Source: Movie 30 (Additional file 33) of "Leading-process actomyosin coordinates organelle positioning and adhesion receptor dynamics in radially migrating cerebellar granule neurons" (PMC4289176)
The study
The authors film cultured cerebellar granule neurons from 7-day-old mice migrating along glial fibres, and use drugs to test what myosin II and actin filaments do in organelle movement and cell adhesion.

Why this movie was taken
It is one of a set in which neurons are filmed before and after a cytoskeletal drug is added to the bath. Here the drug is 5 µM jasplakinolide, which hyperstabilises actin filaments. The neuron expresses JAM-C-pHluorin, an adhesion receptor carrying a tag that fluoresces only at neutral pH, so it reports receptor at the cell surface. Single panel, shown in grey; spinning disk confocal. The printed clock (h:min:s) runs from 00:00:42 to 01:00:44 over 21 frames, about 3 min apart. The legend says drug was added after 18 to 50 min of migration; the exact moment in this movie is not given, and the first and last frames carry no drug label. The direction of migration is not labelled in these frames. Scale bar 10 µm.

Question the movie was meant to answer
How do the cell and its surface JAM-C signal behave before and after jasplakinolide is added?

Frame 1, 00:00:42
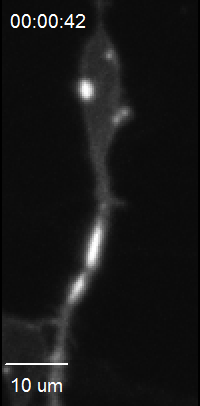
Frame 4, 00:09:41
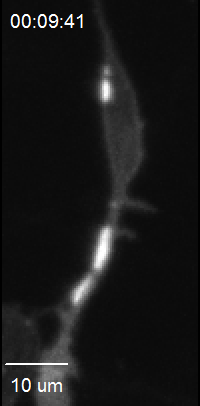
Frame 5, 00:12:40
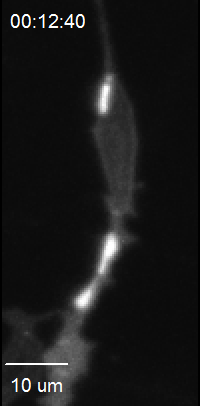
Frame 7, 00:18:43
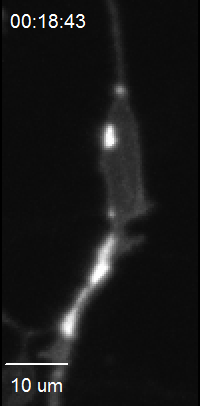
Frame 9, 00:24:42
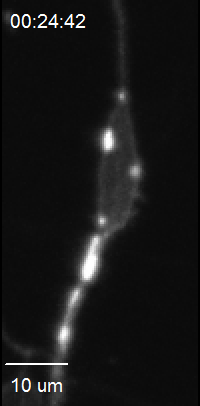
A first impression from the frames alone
Rear contact splitting, patch distortion and lobe collapse occur in the same 3-min step. Seen: between 12:40 and 15:42 the rear streak splits into a spot left behind and a cluster that moves forward, the nearer patch becomes wide and irregular beside a wedge of membrane, and the broad distal lobe collapses into fingers. These sites span most of the visible cell. Inference: a sudden tension release or contractile pulse could couple rear release to the collapse of leading membrane, so that the adhesions start to travel instead of being overtaken. One coincidence at 3-min sampling cannot give order or cause.

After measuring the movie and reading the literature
Granule neuron lurches forward as leading lobe shrinks
In one untreated migrating granule neuron (one event), the rear adhesion patch and the tip of the front one moved forward over at least 6 minutes while a membrane lobe ahead of them shrank, but the reported rear "split" is largely a separate small spot being left behind, and whether the front and rear changes are linked was not tested.

No test of cause could be run: this movie has one untreated event in one cell, 3-min sampling, and no actin, myosin or force label. Linkage between rear and front is therefore untested.

The frames precede the drug: the paper's stills at 15:42 and 30:42 are marked pretreatment. Between 12:40 and 15:42 the pictures do change at all three named sites, with no repeated frame or brightness jump.

The rear change is not a simple division. A dim spot is separate from the bright patch in frames 1-4, merges visually at frame 5 and parts again. Against my reading, the two are one connected object at frame 5, and the spot is brighter afterwards, so fusion and division with exchange of material remain possible.

Nor is the change confined to one step. The rear patch and distal tip keep advancing from frame 6 to 7 whichever position reference is used, and the lobe loses about 12 µm² in each of intervals 5-6 and 6-7. Onset is less clear. Raw positions show a jump starting at 5-6, and lobe area peaks at frame 5, both agreeing with the first reader. After y correction by a faint speck or fibre the advance seems to start by frames 4-5, but those references disagree by up to 0.6 µm per step. The lobe's width at the image edge falls already from frame 4 to 5. The nearer patch widens modestly and does not advance steadily. Wedges beside it occur earlier too. The lobe is cropped and the patches are saturated.

The best reading, at about 0.6, is a normal forward stroke overlapping a leading-process protrusion cycle. A pulse coupling front and rear is possible at about 0.2. The triple coincidence was seen in 0 of 5 other movies by eye. Only two of these show JAM-C, and one of those is too slow. Single elements do recur: an actin-rich protrusion beside JAM-C patches in Movie 21, and rear-patch change with a persisting front in Movies 29 and 32.

The source paper reports adhesion remodelling and somata sliding past adhesions, not this timing, in the passages read. The nearest opened paper, a review, already describes leading-process tension with weaker adhesion at moving somata in granule cells. Another links leading growth-cone collapse to pausing, which goes against the proposed pairing. What is left as new is one possible coincidence in one cell.

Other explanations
(1) A tension release or contractile pulse linking rear release to lobe loss (about 0.2; may be a form of the same stroke). For: common onset interval in raw positions, lobe area peaking at frame 5, spot and patch one object at frame 5. Against: changes continue through 6-7, lobe edge narrows from 4-5, 0 of 5 other movies show the triple. Not tested.
(2) Independent lobe cycling that coincides by chance (about 0.12). For: rear changes without front loss in Movies 29 and 32. Against: chance rate not measured; 1 event.
(3) Lobe response to the neighbouring cell (about 0.05). For: fine fingers reach it at frame 6; its edge shifts 308 to 322 px in 5-6. Against: crude, jagged measurement including thin processes.
(4) Drift, focus or saturation explaining the whole event (about 0.03). Against: stable background, small y drift. Drift does affect timing, and saturation affects patch shape and the merged look at frame 5.

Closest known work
Nearest opened: PMC7490296 (review, passages). For granule cells it summarises leading-process tension, a proximal contraction centre, and the Jiang et al. 2015 detachment assay in which the cell body detaches first in cells with moving somata and the growth cone first in stationary ones. Same: front and rear adhesion vary with the migration phase. Differs: no JAM-C imaging, no timing of lobe loss. Left as new: only one possible pairing of lobe loss with JAM-C patch advance, 1 event. Jiang 2015 and He 2010 were not opened; a check did not find Jiang 2015.
PMC4289176 (source, opened): same cell and probe, adhesion remodelling and passing; no front-rear timing.
PMC11790904 (passages opened): leading-process extension raises tension and activates rear myosin II in olfactory interneurons; extension, not collapse.
PMC10924819 (passages opened): leading growth cones repeatedly extend and transiently collapse, collapse going with the pause phase; this goes against reading lobe loss as part of an advance.
PMC3062553 (passages opened): endocytosis and adhesion release in migrating neurons; no front lobe timing.
PMC6863396 (abstract only): membrane tension and rear retraction in other cells.

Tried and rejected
Drug as cause: rejected, frames 5-7 are labelled pretreatment; brightness jumps at frame 12, perhaps near drug addition (inference). Two scripts failed in part (first statistics; automatic drift) and were replaced by checks. Side-protrusion counts (792 to 1004 px over 5-6) favour a new wedge but include blur halo and the moving soma, so I did not rely on them. My earlier wording that patches at both ends travel together is withdrawn because the nearer patch does not; my earlier lobe shift of 1.6-1.8 um per frame was an uncorrected value; my earlier statement that 5-6 is unexceptional holds only after drift correction.

